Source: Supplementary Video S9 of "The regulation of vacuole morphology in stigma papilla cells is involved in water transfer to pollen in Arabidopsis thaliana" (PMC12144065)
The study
Papilla cells are the long cells on the stigma surface that receive pollen and supply it with water. The authors film their vacuoles live by confocal microscopy, with and without pollen, with drugs, and in a mutant.

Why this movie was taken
It is one of a wortmannin dose series (mock, 1, 10, 33, 100 and 500 µM); this one is 33 µM. Wortmannin inhibits phosphatidylinositol 3-kinase and was already known to affect vacuoles in other plant cells. The stigma was treated, air dried for at least 30 min, then imaged without pollen. Green is 35Spro-TTS::GFP, a GFP targeted to the tonoplast (the vacuole membrane), in the Col-0 background. Single panel, one papilla cell, tip at the top. Stacks were taken every 10 s (five planes, 1 µm apart); the paper's figures use the middle plane, probably also the movie. Clock 0 to 590 s; scale bar 10 µm.

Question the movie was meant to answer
What do the vacuole's shape and membrane do over about 10 min at this dose of wortmannin?

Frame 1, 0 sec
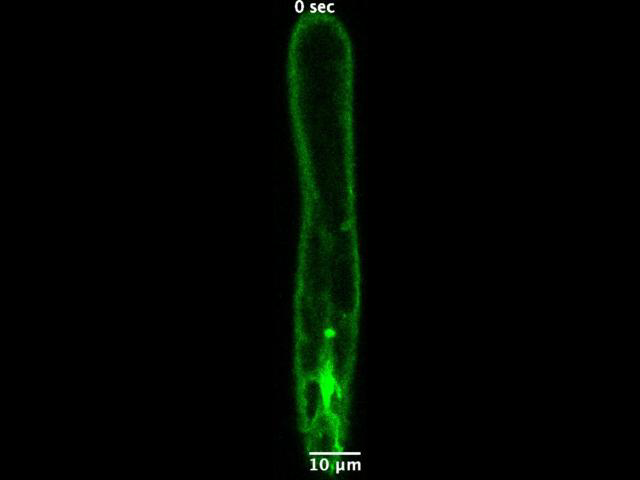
This papilla cell is a turgid, elongated cell whose vacuole stores water and solutes, helping it keep turgor and supply a landing pollen grain. TTS::GFP marks the tonoplast, so membrane appears against an unlabelled lumen, and the thin cytoplasm lies between tonoplast and cell wall. In living plant cells, actin and myosin drive streaming through cytoplasmic strands that cross the vacuole, continually remodelling its membrane. PI3-kinase makes PI3P, a lipid that recruits proteins for traffic to the vacuole and membrane fusion; in Arabidopsis roots, wortmannin promotes vacuole fusion. At 33 µM it may also hit PI4-kinases. The cell has had the drug for at least 30 min, so this is an already treated state, not a baseline.

A single large vacuolar space now seems to fill the distal half, where the tonoplast runs smoothly along the cell edge with no clear strands crossing the lumen. Toward the base, the vacuole is subdivided: membranes enclose smaller compartments around an intensely labelled mass, with a compact bright body just above it. The mass is probably stacked or folded tonoplast, perhaps packed around cytoplasm or the nucleus, though GFP held up in the secretory pathway could look similar. Whether these membranes still move, one frame cannot say.

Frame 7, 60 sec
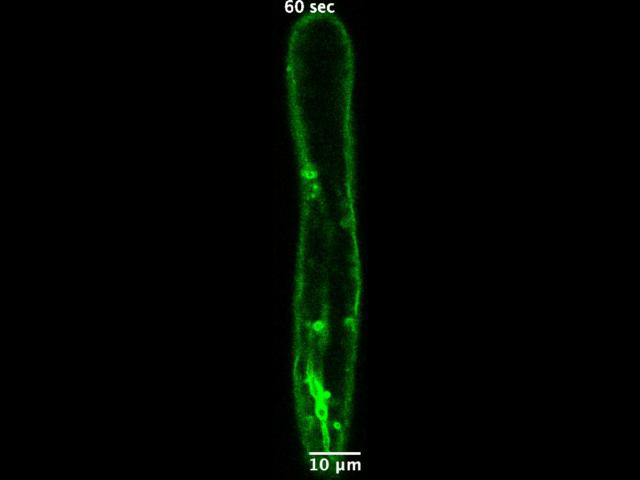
The tonoplast is still highly mobile after at least 30 min in wortmannin, so this dose has not frozen vacuole movement. The basal mass reshapes within each 10 s: it opens into loops, extends a strand toward the tip, sprouts knobs by 50 s, then narrows around a small hollow. A ring with a dark interior is resolved above it at 30 s, probably the compact body seen at the start. These hollows favour folded tonoplast over retained GFP, probably as bulbs of doubled membrane or small vacuoles.

From 20 s, what looks like one ring travels tipward along a faint axial strand, speeding up from about 0.5 to 0.9 µm/s and reaching the cell edge with smaller bodies by 60 s. A body already lies farther tipward at 10 s than the one at 20 s, so more than one may be moving and 10 s sampling leaves its identity uncertain. Such directed movement suggests actin–myosin transport through a cytoplasmic strand.

The membrane enclosing the basal side compartment is no longer distinct by 50 s; that compartment may have fused with its neighbour or left the plane. The large distal vacuole keeps its smooth outline.

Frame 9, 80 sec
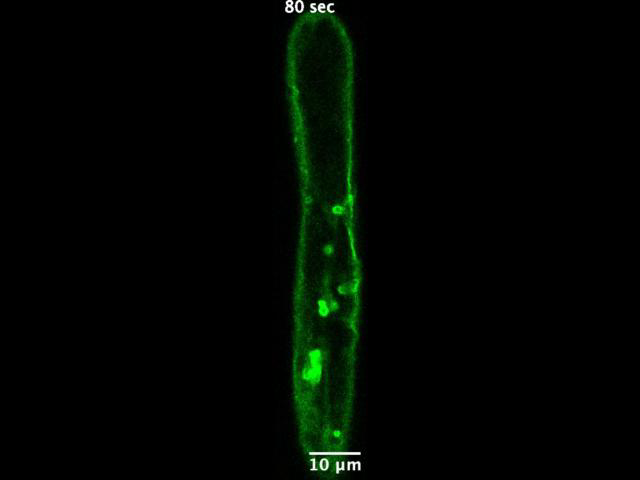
Tonoplast is being carried and reshaped throughout the basal half, and the basal mass is now breaking up or leaving the plane. By 70 s it has parted into a lobed cap and a tail running toward the base; by 80 s only a compact block, lying slightly nearer the tip, remains. A folded, flexible membrane sheet pulled by streaming cytoplasm could do this, though the tail may simply have slid out of focus.

Meanwhile, more rings and solid bodies appear in mid-cell. If two axial bodies are the same ones in successive frames, both advance about 1 µm/s from 70 to 80 s, in the range of actin–myosin transport. Some may have been shed from the mass, but no separation is resolved. A small basal body barely moves, so the whole cell is not drifting.

Along one flank, a blunt tonoplast fold projects inward, probably a bulb or a strand attachment. The distal vacuole remains open and smooth.

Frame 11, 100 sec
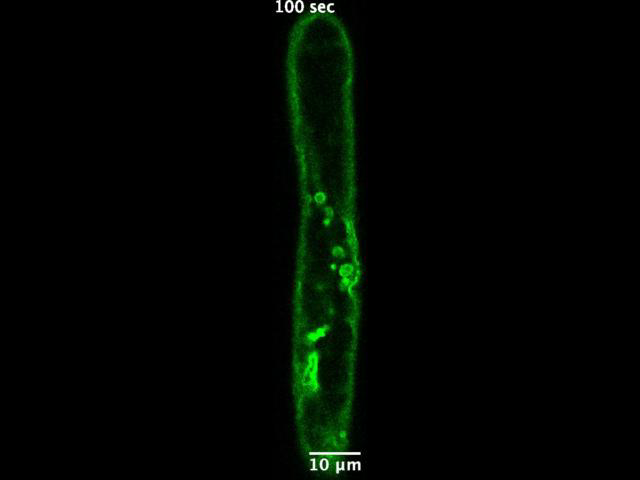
The basal mass is unfolding rather than being lost, which corrects my suggestion that it was breaking up or leaving the plane. By 90 s the compact block has opened into a bent, knobbed structure with a curved arm and a rod on its tipward side. By 100 s it is an elongated loop enclosing narrow dark spaces, with a two-lobed body separate from it in this plane. This strengthens the folded-tonoplast reading: closely packed membranes look solid, then hollow as they part.

The flank fold has become a stack of rings about 7 µm long by 90 s, and a smaller cluster beside a buckled tonoplast by 100 s. The tonoplast there is probably forming bulbs, though small vacuoles docking against it would look similar.

A faint oblique membrane now reaches from the opposite flank toward the mid-cell rings, probably a cytoplasmic strand or sheet swinging through the base of the distal vacuole. Nearer the tip, the lumen stays open.

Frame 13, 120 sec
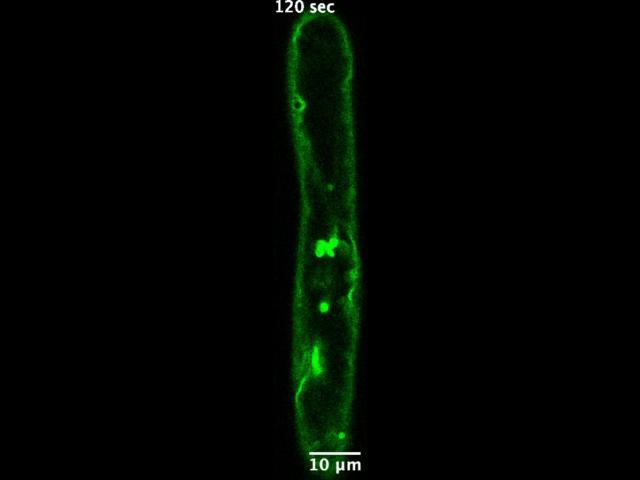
Tonoplast structures are streaming tipward, probably along cytoplasm driven by actin and myosin. What looks like the leading mid-cell ring reaches the flank by 110 s and continues into the distal half, covering about 11 µm, then 7–8 µm, in successive 10 s steps (roughly 0.8–1.1 µm/s). Its start near the oblique strand and its path along the peripheral cytoplasm support that route.

Behind it, a lobed mass appears in mid-cell at 110 s, and by 120 s a knotted cluster lies nearer the tip. Meanwhile the basal loop narrows to a rod, so the basal mass may be losing membrane as well as unfolding, contrary to my last note; focus changes could mimic this transfer. A tonoplast line now runs between the rod's base and the flank, supporting folded vacuole membrane.

On the opposite flank, a ring joined to inward-drawn tonoplast at 110 s looks like a bulb. By 120 s only a thickened patch remains, so it flattened, detached or left the plane.

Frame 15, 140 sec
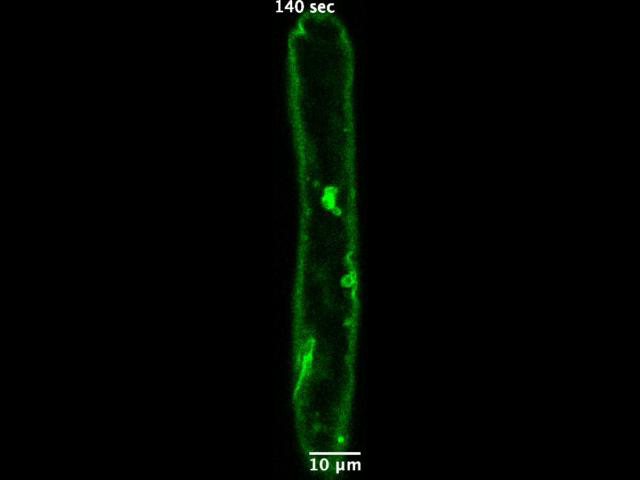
The tonoplast is sorting into moving and anchored structures. The mid-cell cluster advances tipward about 3 µm, then 7 µm, in successive 10 s steps (roughly 0.3, then 0.7 µm/s), flattening crosswise and then rounding up with a ring at its trailing edge. Uneven motor pull or a change of strand could explain this stop-and-go transport, probably by actin and myosin.

A ring about 2.5 µm wide is again sharp on the flank at 130 s, its rim about twice as intense as ordinary flank tonoplast, and stays in place through 140 s. It lies only about 1 µm from the ring seen there at 110 s, so it is probably the same one, which left the plane at 120 s rather than flattening. That fits a tethered bulb of doubled membrane, though the solid axial body last seen at 120 s could have docked there instead.

The basal rod opens into a narrow loop, then stretches along the flank in line with the tonoplast, the best evidence yet that this mass is folded vacuole membrane.

The distal vacuole is no longer smooth throughout: after the tip-bound ring disappears, an inward tonoplast fold forms near the tip and persists. Whether that ring gave rise to it is unresolved.

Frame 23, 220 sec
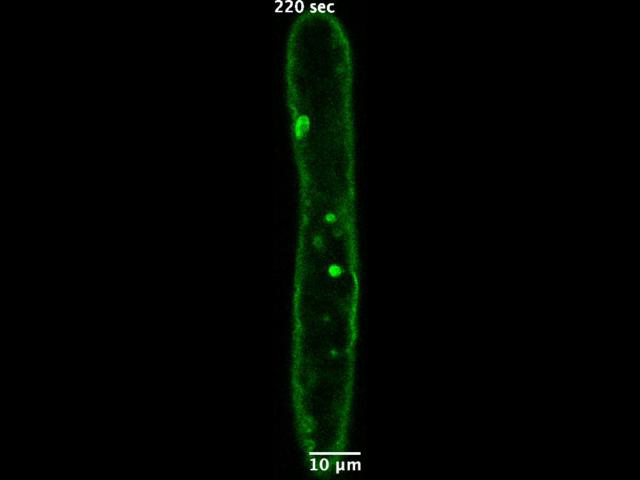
The tonoplast is simplifying: folds have smoothed, leaving one cluster at a flank and several round bodies. Streaming first carries the cluster tipward and sideways onto the flank, where it rounds up from a lobed group of rings into a compact oval. It covers about 4 µm from 170 to 180 s and 2–3.5 µm in each of the next two steps, then slips back about 2 µm toward the base by 210 s and nearly stalls. Motor transport, then loss of pull and anchoring in peripheral cytoplasm, would fit.

The flank ring was not firmly tethered, as I had suggested: by 170 s it stands clear of the flank, then wanders only a few micrometres, looking more solid later. At 200 s, however, a chain of touching round bodies runs from its position to the flank tonoplast. That favours a bulb whose stalk usually lies out of plane, though separate spheres passing each other could look similar. The buckled tonoplast beside it becomes a smooth, intense line.

The basal mass is lost from this plane by 170 s, whether flattened or moved. The tip fold proved transient: membranes angled inward on both sides at 150 s, but the tip is smooth from 180 s, so remodelling there is reversible.

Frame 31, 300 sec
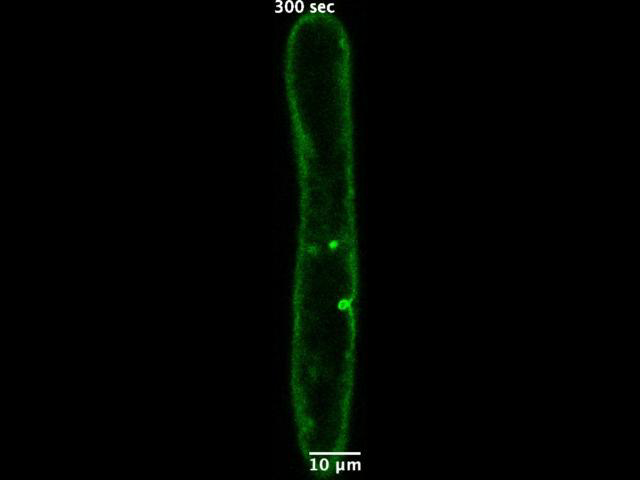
The tonoplast keeps simplifying into one large open vacuole with a few round bodies, which still move in both directions. What looks like a single ring, about 2.5 µm wide and hollow at 250 s, slides baseward along one flank at roughly 0.45–0.65 µm/s until 270 s. Its rim is about twice as intense as the flank tonoplast, as two stacked membranes would give. Meanwhile, a small solid body moves tipward through mid-cell, more slowly and unevenly: about 10 µm from 260 to 300 s, in 10 s steps of less than 1 to nearly 4 µm. Opposite headings side by side argue against drift of the whole cell or bulk flow, and probably reflect actin–myosin transport along separate cytoplasmic tracks.

At 300 s, a ring meets an inward point of the flank tonoplast, the clearest sign yet that some rings are bulbs joined to the vacuole membrane. Whether this is the same ring, reversing course, is unresolved.

The cluster I called anchored leaves this plane by 230 s; a brief rod there at 270 s may be part of it returning. The beaded, buckled flank tonoplast at 230 s is largely smooth by 260 s, so such folding remains reversible.

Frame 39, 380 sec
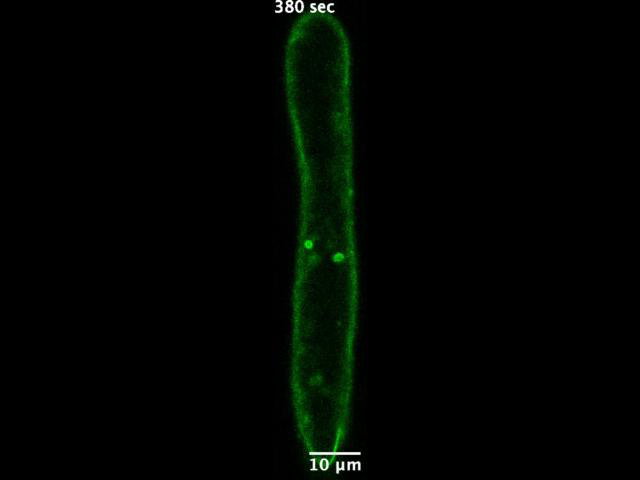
The vacuole stays as one large open compartment, while two round tonoplast bodies wander through mid-cell. If the flank ring is the body seen beside it at 310 s, it moved about 3.5 µm inward and tipward as the tonoplast's inward point flattened. A bulb could have pinched off or kept an out-of-plane stalk; a sphere that only touched the membrane would look the same, so my evidence for a joined bulb weakens. It then drifts tipward about 8 µm over 60 s, averaging 0.13 µm/s but in uneven 10 s steps from under 1 to about 3 µm, and turns back by 380 s.

The second body moves tipward, reverses after 330 s, swings nearly 5 µm baseward and toward the opposite flank by 350 s, then nearly parks there, with a hollow centre. These slow, irregular, turning paths could be Brownian drift in watery lumen, or intermittent pulling along strands; fast streaming is no longer evident.

The intense flank tonoplast at 310–340 s evens out, and a similar stretch appears near the base by 370 s, so local membrane remodelling continues.

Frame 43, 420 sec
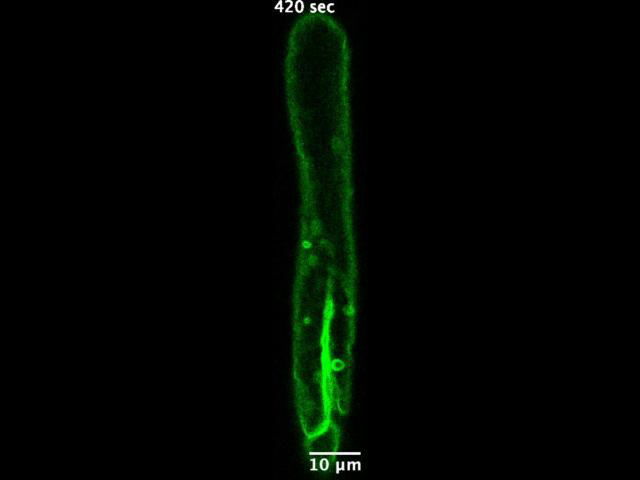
The tonoplast is building a long axial fold that re-divides the basal half of the vacuole, so the simplification I described was a phase rather than an end state, and fast motion has resumed. The intense basal stretch extends tipward in accelerating steps, about 2, 5, 9, then 13 µm per 10 s, until it spans some 30 µm. By 420 s it has thickened, bends to join the flank tonoplast near the base, and borders a separate basal compartment.

Probably actin and myosin are pulling a cytoplasmic strand or sheet, lined by tonoplast on both faces, through the lumen; its intensity suggests stacked membrane, perhaps from the basal mass lost earlier. A sheet swinging into this plane could mimic such growth.

A round body beside the fold moves the same way but lags: it advances only about 2 µm per 10 s to 410 s while the fold's tip runs ahead. If a ring against the fold at 420 s is the same body, it then jumps about 10 µm. That ring is probably a bulb carried by the sheet. Meanwhile the mid-cell flank ring barely moves, and the distal vacuole stays open, so this remodelling is local.

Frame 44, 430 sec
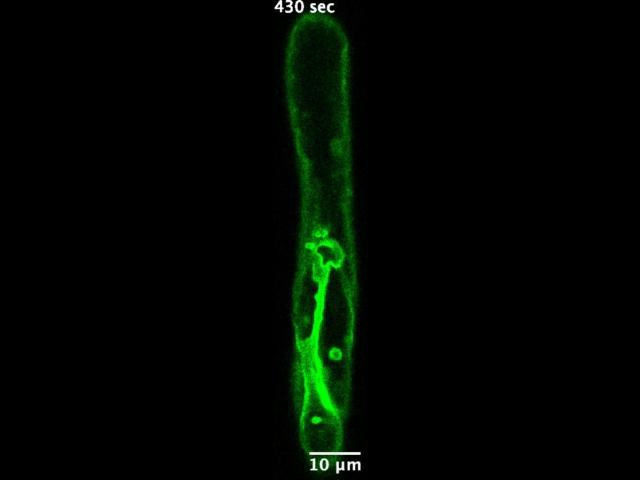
The axial fold now looks like part of a broad tonoplast sheet, and it is still being reshaped quickly. Its tipward end advances about 7 µm in 10 s and meets an irregular loop roughly 5 µm across, with small rings just beyond. A faint arc already lay where the loop is now, so part of this membrane was probably waiting out of focus and came into the plane as the fold reached it. Closely packed membranes may also be parting there as actin and myosin pull cytoplasm tipward. The bright body at the loop's edge sits where the mid-cell flank ring was parked, so the sheet has probably reached that ring rather than carried it.

Toward the base, grainy membrane signal spans the gap between the fold and one flank, as expected of tonoplast cut at a grazing angle, so a sheet fits better than a thin strand. The fold's base has swung to the opposite flank and now caps a wider basal compartment holding a bright body; that compartment may have enlarged or rotated into the plane.

The ring beside the fold now stands clear of it after moving only about 2 µm, which weakens my bulb reading unless a stalk lies out of plane. Its rim, about twice as intense as the flank tonoplast, still fits doubled membrane. The distal vacuole remains open.

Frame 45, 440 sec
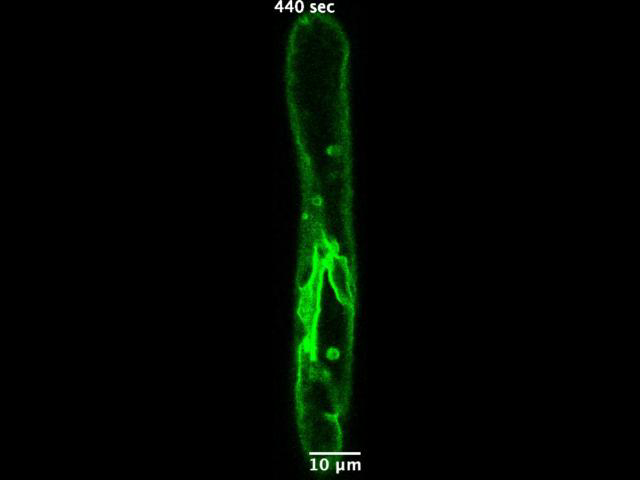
The tonoplast sheet is being hauled tipward and spread into separate leaves, and the basal partition it formed has opened in this plane. The axial fold's basal end now stops bluntly about 10 µm nearer the tip, and the grainy sheet beside it shifts by a similar distance. The fold's leading end barely advances, so membrane is gathering in mid-cell. There it splays into one leaf reaching each flank, plus a central rod. The loop has probably stretched baseward into a narrow pocket about 10 µm long that meets the flank tonoplast.

A short hook remains near where the fold capped the basal compartment, perhaps a remnant left as the sheet pulled away. Fusion of the two lumens is possible, but the sheet may simply have left the plane.

The ring beside the fold stays put, further weakening my bulb reading. A small ring now lies about 6 µm tipward of the earlier cluster, consistent with actin–myosin transport at 0.6 µm/s if it came from there.

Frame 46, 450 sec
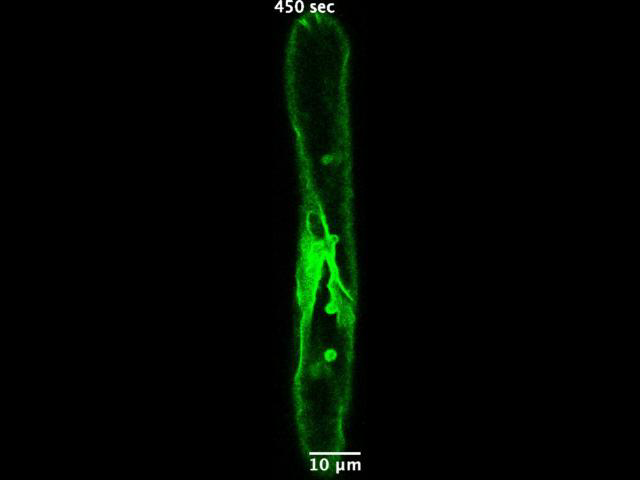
The tonoplast sheet now spans the cell as an oblique partition, so the vacuole is being re-divided higher up as its base clears. The free rod is no longer distinct. It has probably swung against the near flank, where a broad grainy face and intense flank tonoplast now lie. From mid-cell a strand newly reaches about 10 µm tipward to that same flank, while a leaf slants almost to the opposite one. Cytoplasm drawn along actin by myosin could spread and anchor a sheet this way, though tilting would look similar.

A round body about 2.5 µm wide sits on the basal margin of the opposite leaf, and a smaller ring sits on the strand. Their apparent continuity with membrane favours bulbs, at least for these two. The free ring nearer the base barely moves.

The basal hook has gone from this plane, supporting withdrawal of the lower partition. Short inward folds appear at the cell tip, so remodelling is no longer confined to the basal half.

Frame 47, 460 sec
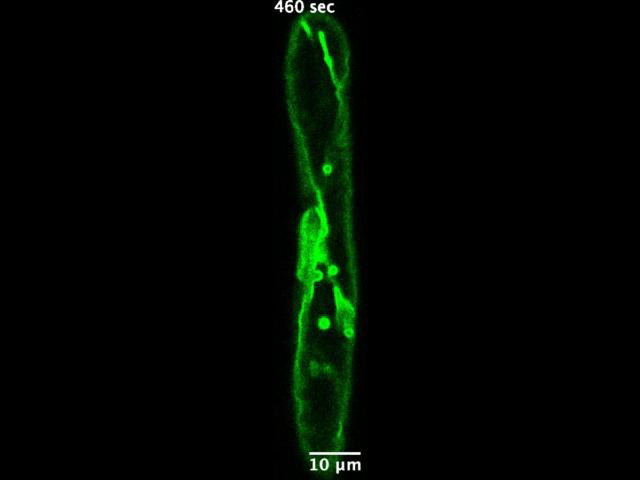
The tonoplast partition is parting in mid-cell while a new fold divides the tip, so remodelling now involves both ends of the vacuole. On one flank the broad grainy face draws about 8 µm tipward and gathers into an oval, lobed mass, filling the pocket that was open. On the other flank the leaf shrinks to a wedge. A dark gap now separates them, bridged only by a small round body and faint membrane, so the lumens may be reconnecting here, unless the sheet has tilted.

A round body now sits free in that lumen. It could be the bulb released from the leaf, moving about 3 µm baseward, or the formerly free ring moved about 6 µm tipward; another ring appears against the flank. My bulb reading for the leaf body is therefore weaker.

Near the tip, an intense fold about 12 µm long joins one flank and sets off a narrow side compartment. Actin and myosin probably pulled in this doubled membrane, though a sheet swinging into the plane would appear as suddenly.

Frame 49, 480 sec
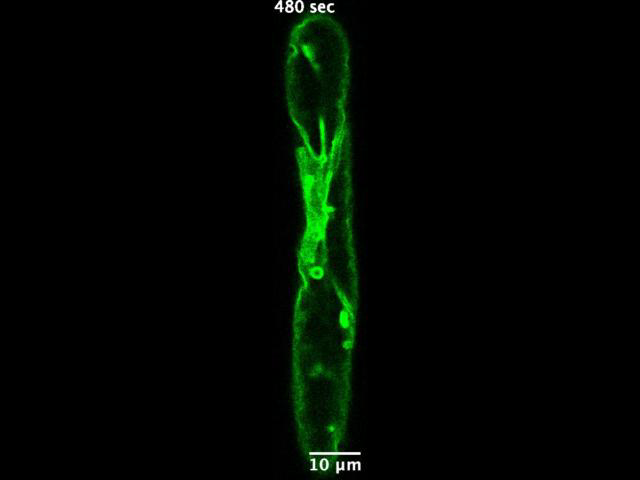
The tonoplast is re-dividing the vacuole with a long central sheet, weakening my suggestion that its lumens had reconnected. By 470 s the lobed mass extends about 8 µm tipward into a grainy column edged by intense membrane, linked to the opposite flank by a wedge and ring-shaped bodies. Its tipward advance then slows to about 3 µm in 10 s. Tonoplast from both flanks now converges above it, closing the distal vacuole in this plane. The basal link thins by 480 s to an oblique line and compact flank body, so the barrier may be incomplete or partly out of focus.

The tip folds separate and shift baseward, one possibly reaching the new junction. Opposing movements favour cytoplasm pulled along different actin tracks over whole-cell drift. A small inward pocket also forms near the tip.

One bulb at the mass's base barely moves as it resolves into a hollow ring, suggesting a membrane-attached bulb, though attachment is less clear at 480 s.

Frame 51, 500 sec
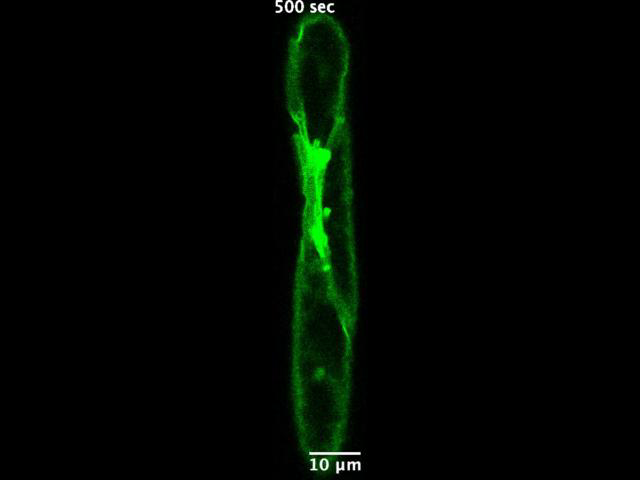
The tonoplast is pulling its folds together into one dense central core, which hangs between the distal and basal lumens. By 490 s the separate tip fold and the axial rod appear as one thin fold about 19 µm long, running from the flank near the tip to the junction. By 500 s only a stub remains, while intense, closely packed membrane fills the junction and the core lengthens to about 21 µm within a narrower column. The fold has probably been reeled in baseward under actin–myosin tension, so its membrane is stored rather than lost, though it may have swung out of plane.

The ring at the column's base moves about 5 µm baseward and sideways by 490 s, standing clear in the lumen, then disappears from this plane; this weakens my attached-bulb reading. The flank bodies go too.

A faint oblique membrane now links the core to the flank, so the barrier looks more complete, while a basal body stays nearly still.

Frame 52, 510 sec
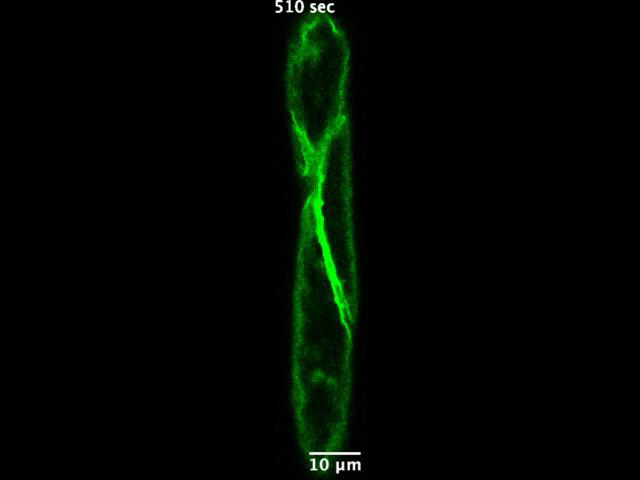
The tonoplast core is being drawn out into a taut partition, so membrane that had gathered at the junction is apparently being redeployed. Within 10 s the dense clump there is gone, and a slim, intense fold follows the former faint oblique link for about 35 µm to the flank. Intense signal reaches 12–15 µm farther baseward, over 1 µm/s if the membrane itself moved. Actin and myosin probably pull cytoplasm along this line, though a sheet turning edge-on would also look thinner and brighter.

The fold splits near its basal end into two parallel lines, supporting paired or stacked tonoplast rather than a single membrane. With the grainy column cleared, the basal lumen shows a rounded end against the fold, separated from the distal lumen by a narrow dark gap, probably cytoplasm.

The bodies beside the core are no longer distinct, merged or out of plane. The basal body becomes two faint patches, and small folds near the tip still change.

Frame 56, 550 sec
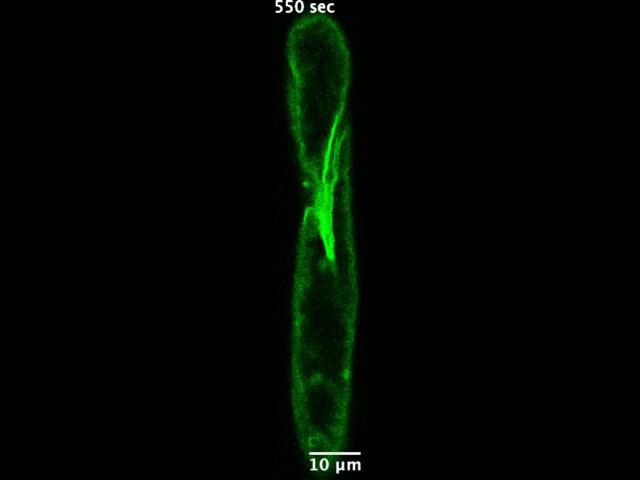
The tonoplast partition lets go at its basal end and shortens, so the barrier I described was short-lived. The fold still meets the flank at 520 s, but by 530 s its end hangs free about 8 µm nearer the tip. It then creeps about 1–2 µm and recoils roughly 4 µm more by 550 s, leaving the lumens on either side of it continuous in this plane. Actin–myosin tension may have pulled it off its flank attachment, though the sheet could have tilted out of focus.

The membrane seems to be gathered rather than lost: the fold parts into paired lines and a hairpin with a knob at 530 s, then packs into a dense, striated core about 14 µm long, as expected of stacked tonoplast. Two leaves run tipward from it, separated by a narrow dark gap.

Meanwhile, tangled folds and loops at the tip at 520 s become narrow flank folds, and the distal lumen is smooth by 550 s, so this folding is again reversible. A small hollow ring appears at the cell base, while the faint basal body hardly moves.

